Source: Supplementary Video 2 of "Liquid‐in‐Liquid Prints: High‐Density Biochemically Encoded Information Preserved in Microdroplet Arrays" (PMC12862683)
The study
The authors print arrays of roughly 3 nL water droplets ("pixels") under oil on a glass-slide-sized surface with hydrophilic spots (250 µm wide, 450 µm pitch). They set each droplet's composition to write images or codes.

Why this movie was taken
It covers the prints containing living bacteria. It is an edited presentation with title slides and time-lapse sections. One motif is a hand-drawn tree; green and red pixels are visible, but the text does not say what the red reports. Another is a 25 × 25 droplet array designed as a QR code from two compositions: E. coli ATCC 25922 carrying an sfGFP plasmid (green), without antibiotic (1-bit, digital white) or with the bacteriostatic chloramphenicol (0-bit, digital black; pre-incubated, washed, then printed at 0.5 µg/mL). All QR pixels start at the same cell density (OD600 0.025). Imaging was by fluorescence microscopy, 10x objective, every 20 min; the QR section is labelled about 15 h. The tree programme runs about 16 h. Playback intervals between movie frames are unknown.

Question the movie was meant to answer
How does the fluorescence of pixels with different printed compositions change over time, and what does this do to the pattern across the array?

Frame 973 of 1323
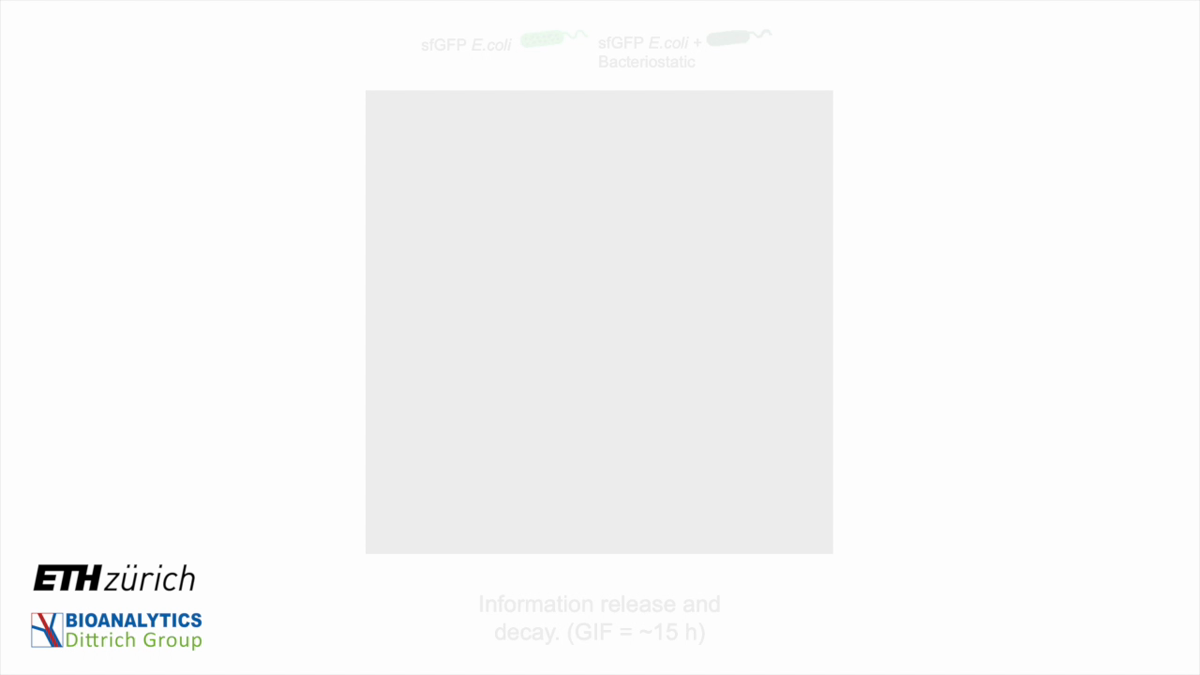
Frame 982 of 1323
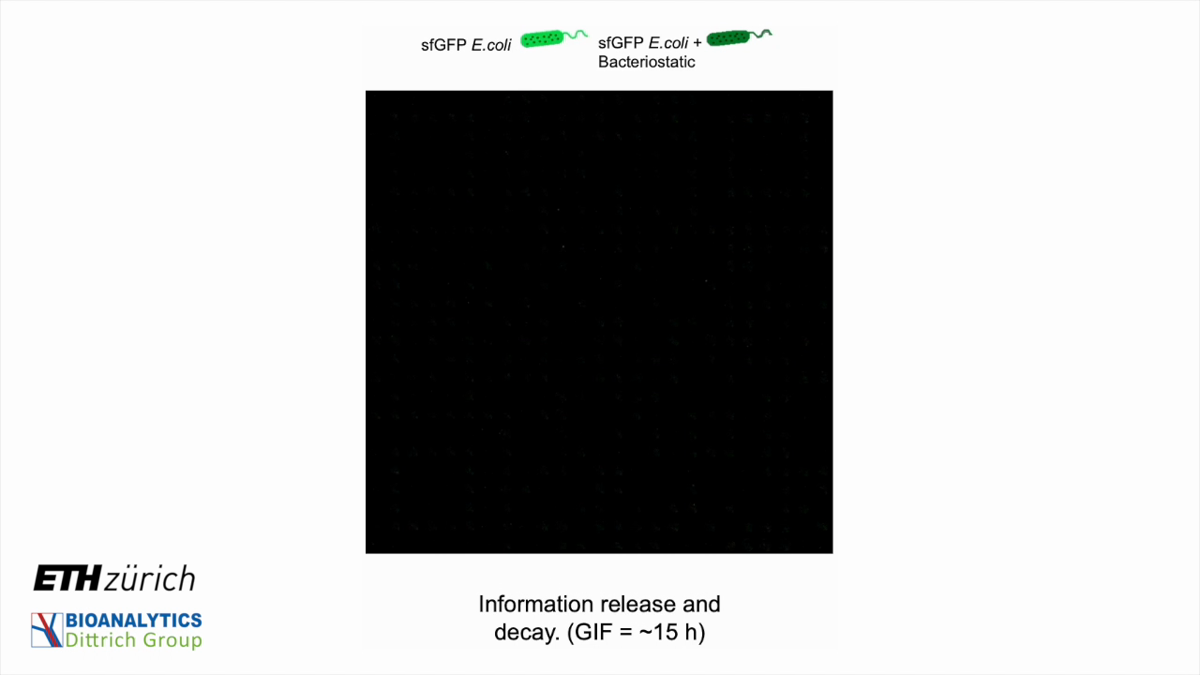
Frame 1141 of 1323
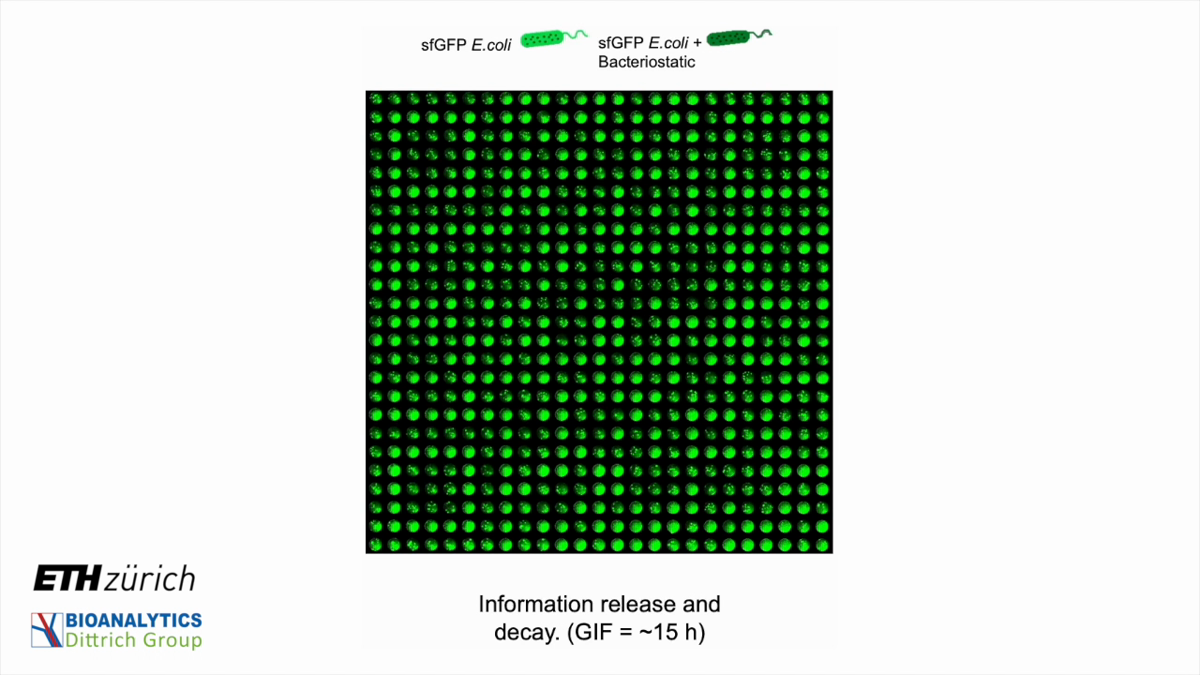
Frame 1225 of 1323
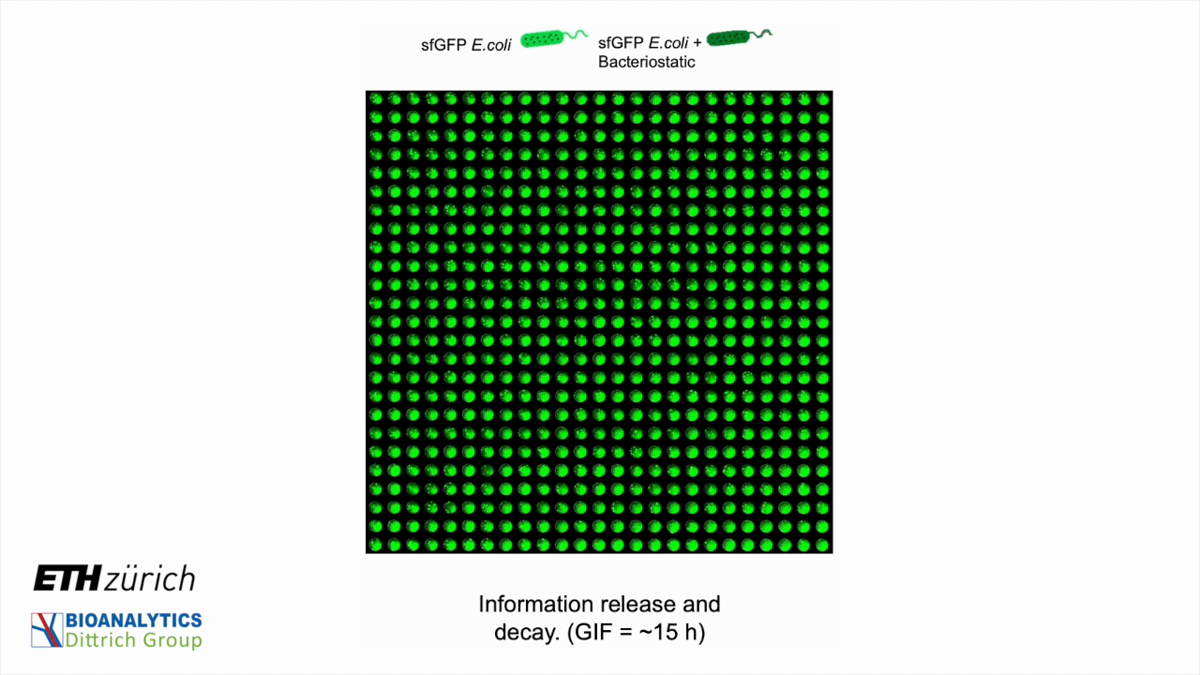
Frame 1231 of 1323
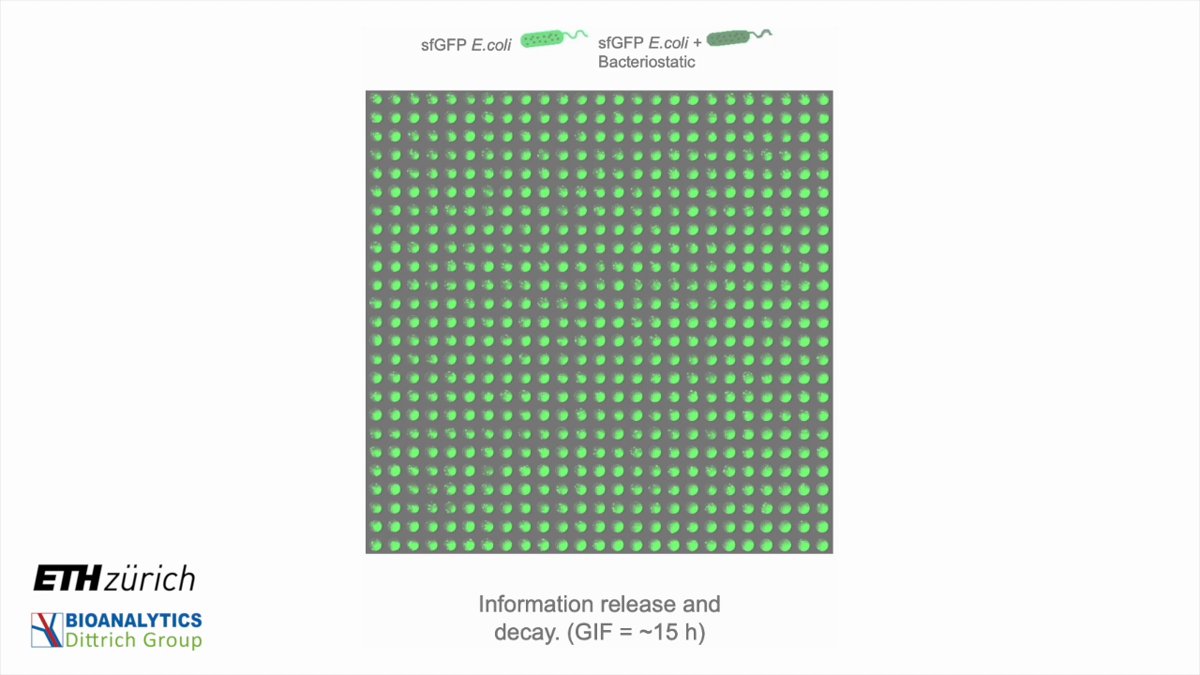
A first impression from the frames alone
Treated cultures brighten from a few fixed bright points, with diffuse signal filling in later. Seen: treated droplets carry sparse specks by 1022-1091. The specks brighten strongly by 1126-1141 and keep their positions while diffuse sfGFP spreads around them by 1225. Established: OD600 0.025 in 3 nL predicts roughly 60 founders, and partial ribosome inhibition can divide a population into faster- and slower-growing cells. Inference: only some cells may recover early and found microcolonies, so the average droplet curve would hide a single-cell split. Untreated droplets are also patchy at 1022, so clumping or surface attachment common to both conditions, more visible when growth is slow, is a serious alternative. At 10x, specks cannot be equated with founders.

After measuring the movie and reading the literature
Drug-slowed bacteria brighten first from fixed spots
In one print of tiny droplets, bacteria slowed by chloramphenicol first lit up as fixed bright spots and only later filled the droplets, while untreated bacteria were already more spread out at the same total brightness.

The tests that would settle the cause cannot be run here: founders were not counted, there is no mock-soaked and washed untreated culture, and this is one print. What follows separates what is seen from why.

Seen: chloramphenicol-treated droplets brighten first as discrete points that keep their places, and the rest of the droplet fills in later. The mask gave 310 untreated and 315 treated droplets, close to the paper's 309 and 316. From frame 1042 to 1090 the pattern inside a treated droplet correlates with itself above 0.8 in 315 of 315, against 0.02 with other droplets, so shared optics do not make it.

Untreated droplets at the same total brightness, reached earlier, are patchy too, but less. Treated droplets are lumpier than the untreated median in 313-315 of 315 at the three dimmest matches; from 1114 the difference nearly vanishes, 186 and 180 of 315. The number of resolvable peaks does not separate the conditions. Untreated patterns also persist, somewhat less strongly. The background-to-peak ratio rises from 1066 to 1126 in 315 of 315 treated droplets for black-level offsets up to 8, and in 308 with 15. Display clipping exaggerates the gaps but does not create the change.

Why is untested. At about 25 µm per pixel, specks are not founders. Visible specks brighten at similar rates. A two-part fit is sometimes preferred, but its parts overlap and the preference depends on the offset. Published E. coli microcolonies under sub-MIC chloramphenicol grow alike. I favour cells or small clumps growing where they settled, with drug-slowed growth and dispersal, at about 0.45.

One result goes against dispersal alone: neighbouring treated droplets differ in total signal 1.25-1.41 times more than untreated ones. Fewer or more unequal founders would do that. So would clumps, since only the treated culture is described as soaked in 40 mg/L chloramphenicol and then pelleted and washed three times. The first reader's idea, a hidden split into early and late recoverers, therefore stays possible but unproved.

Fig. 5 plots droplet means, and I found no passage on structure inside droplets. The nearest paper I opened is PMC5847335; what is left as new is the order of events in liquid, specks then filling. Another opened study saw less aggregation under tetracycline and streptomycin, the opposite direction. Raw 20 min images, a mock-washed control and a non-motile strain would decide.

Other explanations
1. Subset of early recoverers (first reader's inference), about 0.25. For: larger spread of droplet totals, as if about half as many effective founders (inference, Poisson-like); at 1042 simulated lumpiness resembles about 8 equal points or about 15 unequal ones more than 60 equal ones; the 0-bit culture is described as soaked 1 h in 40 mg/L chloramphenicol, which could spread lag times. Against: the simulation confounds founder number with dispersal and clipping; 60 founders cannot be resolved; no clear growth classes. Slow cells under bright specks cannot be excluded.
2. Clumps made by the three pellet-and-wash steps described for the 0-bit culture, about 0.25. For: gives fewer, brighter, fixed points and larger droplet variance together, without a drug-made split. Against: no clump is imaged before signal appears; whether 1-bit cells were washed is not clearly stated.
3. Display artefact, under 0.05 for the whole effect. Clipping is real (52% zero pixels at 1042) and exaggerates the dark gaps; but the matched-signal difference survives offsets to 8 grey levels in at least 313 of 315 droplets, and other-droplet correlation is 0.02.
4. Resistant mutants: unlikely (inference), since from 1030 every treated droplet has specks.

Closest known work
Nearest: PMC5847335 (opened). E. coli under sub-MIC chloramphenicol forms microcolonies that grow slowly but alike on agar. Same: discrete founders, same drug. Differs: agar, no high-dose soak described for that assay, no liquid phase to fill. Left as new: in liquid droplets, fixed specks first and diffuse signal later, more so than in untreated droplets at matched signal.
PMC12849860 (opened): small E. coli populations in picolitre droplets with tetracycline, streptomycin or ampicillin. Same: droplet populations, ribosome drugs, aggregation noted. Differs: tetracycline- and streptomycin-treated droplets aggregated less than controls, the opposite direction; dynamic incubation; images at 0, 8, 24 h.
PMC10953537 (opened): chloramphenicol-driven bistability in resistant E. coli with acetyltransferase feedback. Differs: the strain here is described only with a kanamycin-maintained sfGFP plasmid.
PMC7039976 (not opened, abstract opening only): droplet single-cell heteroresistance.

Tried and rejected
Speck counts at matched signal as a founder test: came out against, similar in both conditions and limited by resolution. Point-source simulation: several founder number and spread combinations fit, cannot choose. Two-class test of speck growth: offset-dependent, overlapping parts, not taken as evidence for or against a small split. Pure threshold account of the filling: not supported (308-315 of 315 droplets rise at all offsets tried), though offset size is fitted, not known. My first draft said persistence is alike at matched signal; the proper test shows a treated excess, large early (315 of 315 above the untreated median) and small late (203 of 315). First grid fit covered 13 columns, redone for 25. Tree sections: too coarse.

